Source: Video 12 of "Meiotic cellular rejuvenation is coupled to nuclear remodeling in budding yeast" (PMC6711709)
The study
The authors film diploid budding yeast (Saccharomyces cerevisiae, SK1 background) that have been starved to induce meiosis and gamete formation. They follow fluorescently tagged nuclear components, including proteins of the nuclear pore complex, in young and aged cells.

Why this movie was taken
It follows a nuclear pore protein together with the vacuole (the yeast equivalent of the lysosome) in young cells (strain UB15890; no gene deletion is mentioned). Nup170-GFP, an inner ring nucleoporin, marks nuclear pore complexes; Vph1-mCherry marks the vacuolar membrane. The colours are not stated for the file, but green is presumably Nup170-GFP and magenta Vph1-mCherry. Single panel with several cells in view; the caption refers to one young cell but does not say which. Wide-field, deconvolved images; the matching figure uses maximum projections over 6 µm. The methods give one image every 15 min for 15–18 h at 30°C; no clock is printed. Playback is four time points per second. Scale bar 2 µm. The striped strip along the bottom edge is not explained and is probably an image-edge artefact.

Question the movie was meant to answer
How do the nucleoporin signal and the vacuole marker each change during gametogenesis, and how are any changes related in time?

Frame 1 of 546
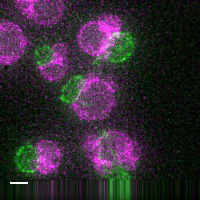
These starved diploid yeast are becoming gametes, and each cell's nucleus and vacuole are marked. Nup170-GFP sits in the inner ring of nuclear pore complexes and so outlines the nuclear envelope. Vph1-mCherry, a subunit of the proton pump that acidifies the vacuole, outlines the membrane that keeps degradative enzymes away from the cytoplasm. Yeast nuclei go through both meiotic divisions without dismantling their envelope, so pore complexes must be either passed to the four gamete nuclei or left behind. Other work shows that the mother cell's vacuole finally ruptures and its proteases clear whatever the spores did not enclose. The movie tests whether loss of nucleoporin signal coincides with that rupture.

The cells have not yet divided their chromosomes. Each fully visible cell has a single rounded nucleus, about 2–3 µm across, with Nup170 dotted around its rim, as expected for pores spread over an undivided envelope. This fits premeiotic or prophase I cells, though the markers cannot separate these stages. The vacuoles are intact and large, often wider than the nucleus, and several look lobed or clustered. Each presses against its nucleus; the overlapping signal there could reflect nucleus–vacuole contact or just projection through depth.

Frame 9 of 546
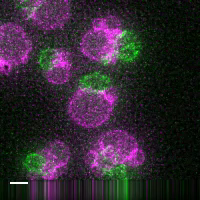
The cells remain undivided, but their nuclei and vacuoles have shifted against each other in what is probably a single 15-min time point. The central cell shows this best: its nucleus now sits about a sixth of a turn or more further around the vacuole and is flattened against it, with the joint Nup170–Vph1 signal still along the shared face. That the overlap follows the nucleus favours close apposition over chance projection, though it does not prove a nucleus–vacuole junction.

In other work, actin-driven pulling on telomeres moves and deforms prophase I nuclei, which could contribute here. The whole cell may instead have rolled, since no cell outline is marked. Rolling could also explain the smaller-looking nucleus in the lower-left cell.

The vacuoles' lobes are rearranged, as expected of a fluid membrane, yet every Vph1 boundary looks intact. Nup170 still covers each nuclear surface in scattered spots, so pores have been neither sorted nor lost.

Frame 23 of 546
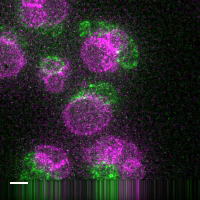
The upper-right nucleus is probably being drawn out by the meiosis I spindle while its envelope stays in one piece. Over what is probably 30 min, Nup170 went from one compact nucleus to a dumbbell of two dotted lobes on different sides of the vacuole, then to lobes still joined by patchy signal arching over it. In another cell of this study with labelled histone, Nup170 takes the same shape while the chromosomes lie in two masses. Prophase telomere pulling could also deform a nucleus, but in other work individual pulls last only seconds (PMC8656277), so it explains less well two lobes held through successive images.

The central nucleus first slid to one side with a small, whiskered knob protruding, then spread into a crescent over the vacuole. It never shows two clear lobes, so prophase deformation and early elongation seen obliquely both remain possible. The lower-left nucleus has also lost its round outline.

Nup170 follows the extended surfaces, and its dimmer look probably reflects spreading or focus rather than loss. Vph1-marked lobes rearrange, but no vacuole has ruptured.

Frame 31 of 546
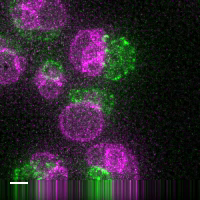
The upper-right nucleus has drawn its two lobes back into one body, as expected between the meiotic divisions if its envelope was never cut. In what is probably a single 15-min step, its Nup170 went from two masses draped around the vacuole to a single dotted, rounded surface beside it. In the histone-marked cell from the same study, the two chromosome masses likewise approach and their lobes merge within one step just before meiosis II. Regathering therefore does not argue against anaphase I, although a reversible prophase deformation or two lobes superimposed in the projection cannot be excluded. A small Nup170 knob with some Vph1 overlap remains at the vacuole's edge, and could be a protrusion still held against it.

The central nucleus is still spread over its vacuole, with denser signal toward its two ends, so the cells are not changing shape in step. Nup170 looks stronger on the regathered upper-right nucleus, which fits pores concentrating on a more compact, better-focused surface rather than new synthesis. The vacuoles have reshaped their lobes, but their Vph1 boundaries persist, with no sign of rupture.

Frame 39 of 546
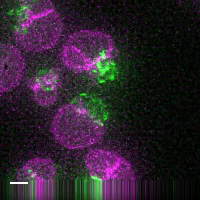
The upper-right cell is probably beginning to sort its pores, as yeast do in meiosis II. In what is probably one 15-min step, Nup170 went from a broad, dotted surface to a compact, crumpled mass of coarse, bright patches. The brightest area roughly doubled while the cell's total Nup170 changed by only about 5%, so existing pores are being concentrated, not made or lost. In the histone-marked cell, pores gather in the same way in the step after the two meiosis I lobes merge, as the chromosomes form four masses. A folded envelope or rotation to a narrower view could add to the effect.

The same cell's vacuole has reorganised its crowded lobes into a broad compartment beside a smaller one, perhaps by fusion, and it curves around the nucleus. The central nucleus remains a cap on its vacuole, with brighter Nup170 streaks. The lower two nuclei have largely moved out of view, so their smaller Nup170 signal does not show loss. Vph1 boundaries remain closed, without rupture.

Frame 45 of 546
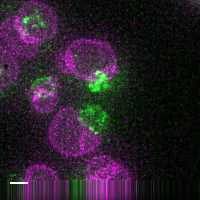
The upper-right cell has gathered its pores into an even tighter mass, strengthening the reading of meiosis II sorting, while the central nucleus has rounded up. In what is probably one 15-min step, the upper-right Nup170 became a dense clump about 2 µm wide, with Vph1 overlap where it meets the vacuole and a faint haze beside it. The cell's total Nup170 stayed constant, as expected if pores are collected rather than degraded. Further folding or a narrower view could contribute, and with chromatin unmarked the pore-poor nuclei cannot be identified.

The central nucleus was a cap on its vacuole and is now a dotted, near-spherical body about 3 µm across, touching the vacuole on one side. It could have relaxed from a prophase deformation, or regathered between divisions as the upper-right nucleus did earlier; without clear lobes beforehand the movie cannot decide.

The upper-right vacuole now shows one dominant compartment with a narrow side lobe, while the central vacuole shows a new small lobe. Vph1 boundaries persist, so the clumping precedes any visible rupture.

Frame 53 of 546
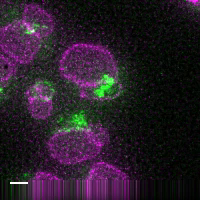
The central cell may now be starting the pore gathering already under way in its upper-right neighbour. In what is probably one 15-min step, its dotted sphere became a dense, irregular mass with a thin skirt of Nup170 spread along the vacuole, again on a different side of it. A rounded nucleus followed by a dense mass is the order the upper-right cell showed two steps earlier, which favours meiosis II over renewed prophase pulling, although whole-cell rolling could add to the shift.

In the upper-right cell, Nup170 has neither returned to a dotted sphere nor split into separate bright nuclei. Its clump is now a chain of coarse, bright patches about 3 µm long. Persistence through three sampled steps strengthens the case for sorted pores held together.

A Vph1-bounded lobe now curves around the clump's outer side, so vacuole probably flanks or overlies it. Overlap in the projection cannot show engulfment. The vacuolar boundaries persist, so nothing here indicates pore degradation.

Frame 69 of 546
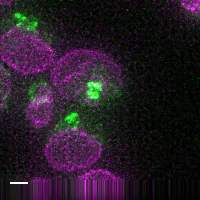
Pores are now gathered to one side in three cells, as expected of regulated sorting in meiosis II. In the central cell, Nup170 first occupied two separate areas along the vacuole, then within probably 15 min became one bright clump, with only dim haze alongside. The upper-left cell first gathers a clump beside its vacuole and then spreads it into coarse patches, and the upper-right clump persists without returning to a sphere.

In other work, yeast in meiosis II leave most core nucleoporins in an envelope-bound mass outside the forming gametes (PMC9754704). In the histone-marked cell from this study, that mass lies between four chromatin masses that carry almost no Nup170. The faint haze here could be such pore-poor nuclei, but chromatin is unmarked. The small cell at left keeps dispersed Nup170 around a rounded nucleus and is not following.

The upper-right vacuole has folded into a crescent around the nuclear region. Its Vph1 boundary is fainter but continuous, so clustering comes before any visible rupture.

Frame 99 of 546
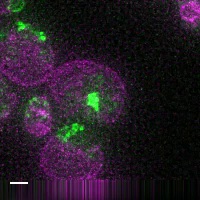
Three cells are holding most of their pores apart over what is probably about an hour, as expected if a discarded envelope compartment persists before it is cleared. In the upper-right cell, the Nup170 patches have merged into one dense block about 2 µm long, and its total signal holds steady. Such stability argues against prophase-type pulling, whose individual movements last only seconds. Fainter Nup170 beside it could be gamete nuclei with few pores, though chromatin is unmarked.

The sorted mass looks different in each cell. The central cell's clump has loosened into a patchy band along its vacuole, with a separate dim Nup170 patch, possibly a gamete nucleus, at the far side. The upper-left cell holds two clusters joined by a thin strand. In the histone-marked cell the mass likewise spreads into a winding band between gamete nuclei after about an hour, so loosening need not mean sorting has failed. The small left cell still has pores spread around its nucleus.

The upper-right vacuole now extends further around the nuclear region. Vph1 rims are blurrier, from focus, bleaching or early membrane change, but remain traceable. The clump has therefore outlasted an hour without visible rupture or Nup170 loss.

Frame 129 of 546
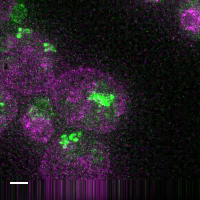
The mother cells are still holding their sorted pores outside faint, probably nuclear regions, and the first compact gamete-vacuole-like bodies are probably appearing, over what is probably about an hour. In the upper-right cell the Nup170 mass stayed compact, then in one step spread into a bar about 3 µm long that persists, with no loss of signal. The discarded envelope is probably being rearranged between gamete nuclei as they separate or become enclosed, though a turned cell could show the mass edge-on. Dim Nup170 lies on both sides of it.

The central cell's pores stay on one side and break into round, ring-like clusters, possibly envelope fragments or vesicles, with dim Nup170 regions beside them. The upper-left cell's two clusters have lost their linking strand. The small left cell keeps pores around its nucleus, as expected if it has not reached this stage.

Inside the upper-right and upper-left cells, Vph1 now also collects in small patches within the older outline, which remains traceable. They could be new gamete vacuoles or infolded parts of the old one. The persisting rims and undiminished Nup170 argue against rupture or protease release yet.

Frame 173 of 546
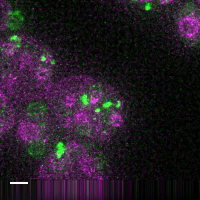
The most advanced mother cell, the upper-right one, is breaking its discarded pore mass into pieces while its gametes probably build new vacuoles, over what is probably about 90 min. Its Nup170 bar held for most of that time, then in the last step became about four smaller pieces, whose combined signal is roughly a third lower. Loss, dispersal or focus could explain that drop. Fragmentation alone need not be digestion: in the histone-marked cell the discarded band also breaks up and dims slowly for hours before it disappears. Around the pieces, compact Vph1 bodies about 1 µm across have become distinct and number about four, as expected for one new vacuole per gamete. The mother vacuole's outer boundary is faint but still traceable, so it has probably not ruptured.

The upper-left cell shows similar Vph1 bodies and shrinking Nup170 clusters, whereas the central cell's clump has compacted and remains bright.

The small left cell has probably entered anaphase I. Its nucleus became two rounded Nup170-marked lobes on opposite sides of the vacuole, joined by a thin Nup170 strand, so one envelope probably still connects them.

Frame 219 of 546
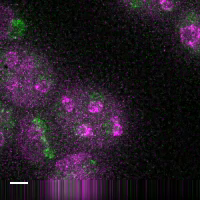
The mother cells have now abruptly dismantled their discarded pores, at the time their vacuoles ruptured. In the upper-right cell, the Nup170 clumps stayed bright for about 30 min while a thin Vph1 boundary still enclosed the cell's interior. In the next roughly 15-min step the clumps vanished and that boundary became diffuse haze. The upper-left cell lost its clumps in the same step, and the central cell one step earlier, as its Vph1 arc faded. Released vacuolar proteases would explain this, as in other work where vacuole rupture digests what the spores exclude (PMC10890087); the sampling cannot order the two events. Defocus is unlikely, because the gamete vacuoles stay visible and the clumps never return.

The signal did not simply disappear. Diffuse Nup170 in the upper-left cell rose by about a third as its clumps went, then declined within an hour. The upper-right and central cells rose slightly beforehand. Tagged fragments probably disperse before they fade.

Four Vph1-marked gamete vacuoles persist and brighten in the upper-right cell, with faint Nup170 beside some, probably on gamete nuclei shielded from the proteases.

The small left cell keeps a Nup170 strand with denser ends along its intact vacuole, probably a prolonged anaphase I.

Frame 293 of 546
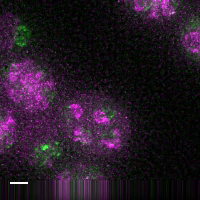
The spores in the most advanced cell (earlier the upper-right one) have kept their own vacuoles and nuclei over what is probably about 2.5 h, so the destruction stayed outside them. Four Vph1-bound vacuoles persist there, changing from rings to crescents, and dim Nup170 forms small patches or rings about 1 µm wide against several, probably newly inherited or made pores on spore nuclei. No discarded clump returns.

The small left cell is following later. Its Nup170 band shortened over three steps, then resolved into one bright focus within dimmer patches, which has held for over an hour. Regathering and then concentration is the order seen in the earlier cells, so this is probably meiosis II sorting; an elongated nucleus turning end-on could also shorten the band. Beside it lies a broad, dim Vph1-marked disc, probably its still-intact mother vacuole. The undivided nucleus at the upper left keeps its dotted rim, so bleaching alone does not explain the earlier clump loss.

In the upper-left tetrad, four vacuoles abruptly become one crowded Vph1 mass, almost 30% brighter, in the last step. Diffuse Nup170 also rises slightly, so a change in how the spores sit or focus seems likelier than synthesis. Compaction of the ascus, known after vacuole rupture (PMC10890087), could contribute; collapse of the vacuoles is possible.

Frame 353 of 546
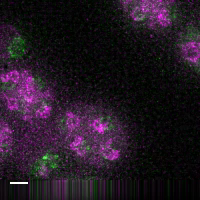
The late cell at lower left is probably assembling at least one gamete vacuole while still holding its discarded pores, repeating the order seen in the earlier cells. Beside its Nup170 focus, a compact Vph1 body about 1 µm across emerges and persists for much of this interval, probably about 2 h in all. It is separate from the broad, dim Vph1 disc that is probably the mother vacuole and still shows no collapse, although a small lobe or remnant of that vacuole is possible, since only one body is clear. The focus stays bright until it looks smaller in the last step, too briefly to call degradation.

The upper-left tetrad's crowded Vph1 mass begins to show ring-like bodies at its edge, but haze still fills the space between them and the total remains above its earlier level. The rings argue against collapse of the spore vacuoles; repacking, rolling or focus has probably blurred them together.

The most advanced tetrad, now central in the field, keeps four vacuoles that change shape without a trend, and dim Nup170 arcs still border several, as expected for spore nuclei lying beside them. Without renewed clumping or loss, the spores seem to have kept their contents protected from the released proteases.

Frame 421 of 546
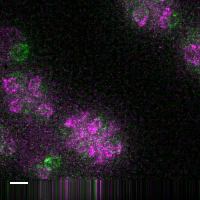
The spores are probably keeping intact vacuoles while the tetrads turn or repack, over what is probably just over 2 h. The left tetrad clears from a crowded Vph1 mass to four separate rings in the last step or so, as the haze between them falls. The central tetrad does the reverse, as its four vacuoles crowd together into bright haze late in the interval. Because the left tetrad's vacuoles reappeared intact, overlap or defocus is likelier than rupture in the central one, though its recovery is still to be seen. The same crowding in a second tetrad also hints at a stage of ascus maturation rather than chance rolling. Dim Nup170 remains beside several vacuoles, as expected for retained spore nuclei.

The late cell's Nup170 focus is bright again, so its shrinkage was not degradation. Dimmer loops now join it in a patchy body about 2 µm wide, and there is still only one clear small Vph1 body beside it. The broad, dim disc alongside is probably the mother vacuole, which has faded but not visibly ruptured. Retained pores with an unruptured vacuole fit the link seen in the earlier cells, although an unmarked, deformed single nucleus could look similar. The upper-left undivided nucleus keeps its dotted rim.

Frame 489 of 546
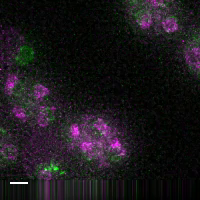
The central tetrad's spore vacuoles have come through intact, supporting overlap or defocus over rupture as the cause of their earlier haze. Over what is probably just over 2 h, the Vph1 haze persists at first, then resolves into four compact bodies that remain separate. The left tetrad also keeps its four vacuoles, although one becomes broader and dimmer. Faint Nup170 patches beside several vacuoles fit retained spore nuclei.

The late cell is reshaping its pore-rich envelope again. Its patchy Nup170 body first breaks up, then flattens into a bright bar beside the small Vph1 body, and finally becomes a row of foci with one set slightly apart. A compact mass turning into a bar and then pieces is what the most advanced cell did with its discarded pores, so this is probably the same sorted mass being rearranged. A nucleus deformed or viewed edge-on would look similar, and chromatin is unmarked. Nup170 stays bright and the broad, dim mother-vacuole disc remains, with no sign of rupture or degradation.

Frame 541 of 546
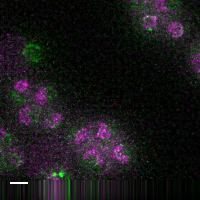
The late cell is probably still holding its pores in a sorted cluster, through several consecutive time points, just under 2 h in all. Its row of Nup170 foci tightens into two bright, adjoining spots with a small set still apart, until the group reaches the image edge. Such lasting concentration strengthens the sorting reading, although chromatin is unmarked and an edge-on nucleus remains possible. Nup170 stays bright and the dim mother-vacuole disc persists, so this cell shows neither degradation nor rupture by the end.

The two tetrads keep four Vph1-bounded vacuoles each, shifting and flickering in shape without trend. Faint rounded Nup170 patches recur beside several, as expected of spore nuclei. The undivided nucleus keeps its dotted rim, a useful internal control against bleaching.

Taken together, pores clustered hours before any visible vacuole failure in the earlier cells, then vanished within a sampling step or so of it. That timing fits protease release clearing the discarded pores, but cannot prove it.

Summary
Starved diploid yeast divided their contents into those that spores keep and those left to the mother cell, whose vacuole can destroy them. Times assume 15-min steps. At about 0.5–0.75 h the first upper-right nucleus formed two joined Nup170 lobes, probably anaphase I, and at 1 h regathered. From about 1.25–2.3 h, three larger cells gathered Nup170 to one side, beside dimmer, probably nuclear, regions. In the upper-right cell this mass and its fragments persisted for about 5 h. From about 4 h, small Vph1 bodies appeared around it, as expected of new gamete vacuoles. Between 6.25 and 6.5 h its Nup170 clumps vanished as its thin mother-vacuole boundary became haze; the upper-left cell lost its clumps in the same step and the central cell one step earlier. Vacuolar protease release probably explains this loss. Afterwards, four Vph1-marked vacuoles and dim Nup170 persisted to about 18 h. A smaller cell lagged: it probably entered anaphase I at about 5.5 h and ended with bright, probably sorted pores and no visible vacuole rupture.

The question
The movie answers most of it. Nup170 changed first in position, clustering while Vph1 boundaries were intact (frames 39–99), then in amount, the clumps disappearing between frames 173 and 219 as the mother-vacuole boundaries gave way. Vph1 shifted from large mother vacuoles to small gamete vacuoles, clearest at frame 293. Clustering preceded visible vacuole failure by about 5 h, whereas clump loss coincided with it to within a step in three cells, most clearly the upper-right one. Diffuse Nup170 rose around the loss and then faded, so tagged fragments probably dispersed before they faded. The 15-min sampling cannot order rupture and loss. Chromatin, spore membranes and proteases are unmarked, so exclusion from gametes and proteolysis are inferred, although a histone-marked cell of the same study shows the same Nup170 sequence around four gamete nuclei.

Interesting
1. The upper-right nucleus stretched into two joined lobes, drew back together, then sorted its pores within about 45 min. The shared envelope probably lets one pore pool be collected once, in meiosis II. I am fairly sure of the lobes and their order, less of the stage names, since chromatin is unmarked. Filming Nup170 with histone and spindle markers at 2-min intervals would test it.

2. Compact Vph1 bodies appeared about 2 h before the discarded pores vanished, suggesting that gametes build vacuoles before the mother's ruptures. I am moderately sure of the order; their origin is unknown, and some could be mother-vacuole fragments. Adding a spore-membrane marker and photoconverting Vph1 before meiosis would distinguish new from inherited protein.

3. The small left cell still held bright Nup170 about 11.5 h after the larger cells lost theirs, beside a dim, apparently unruptured mother vacuole. That fits rupture being needed for clearance, but its sorting is uncertain and one cell cannot establish it. Small size or scarce reserves might also delay it. Comparing starting volume, division times and rupture in many cells, including ones whose vacuoles fail to rupture, would test this.

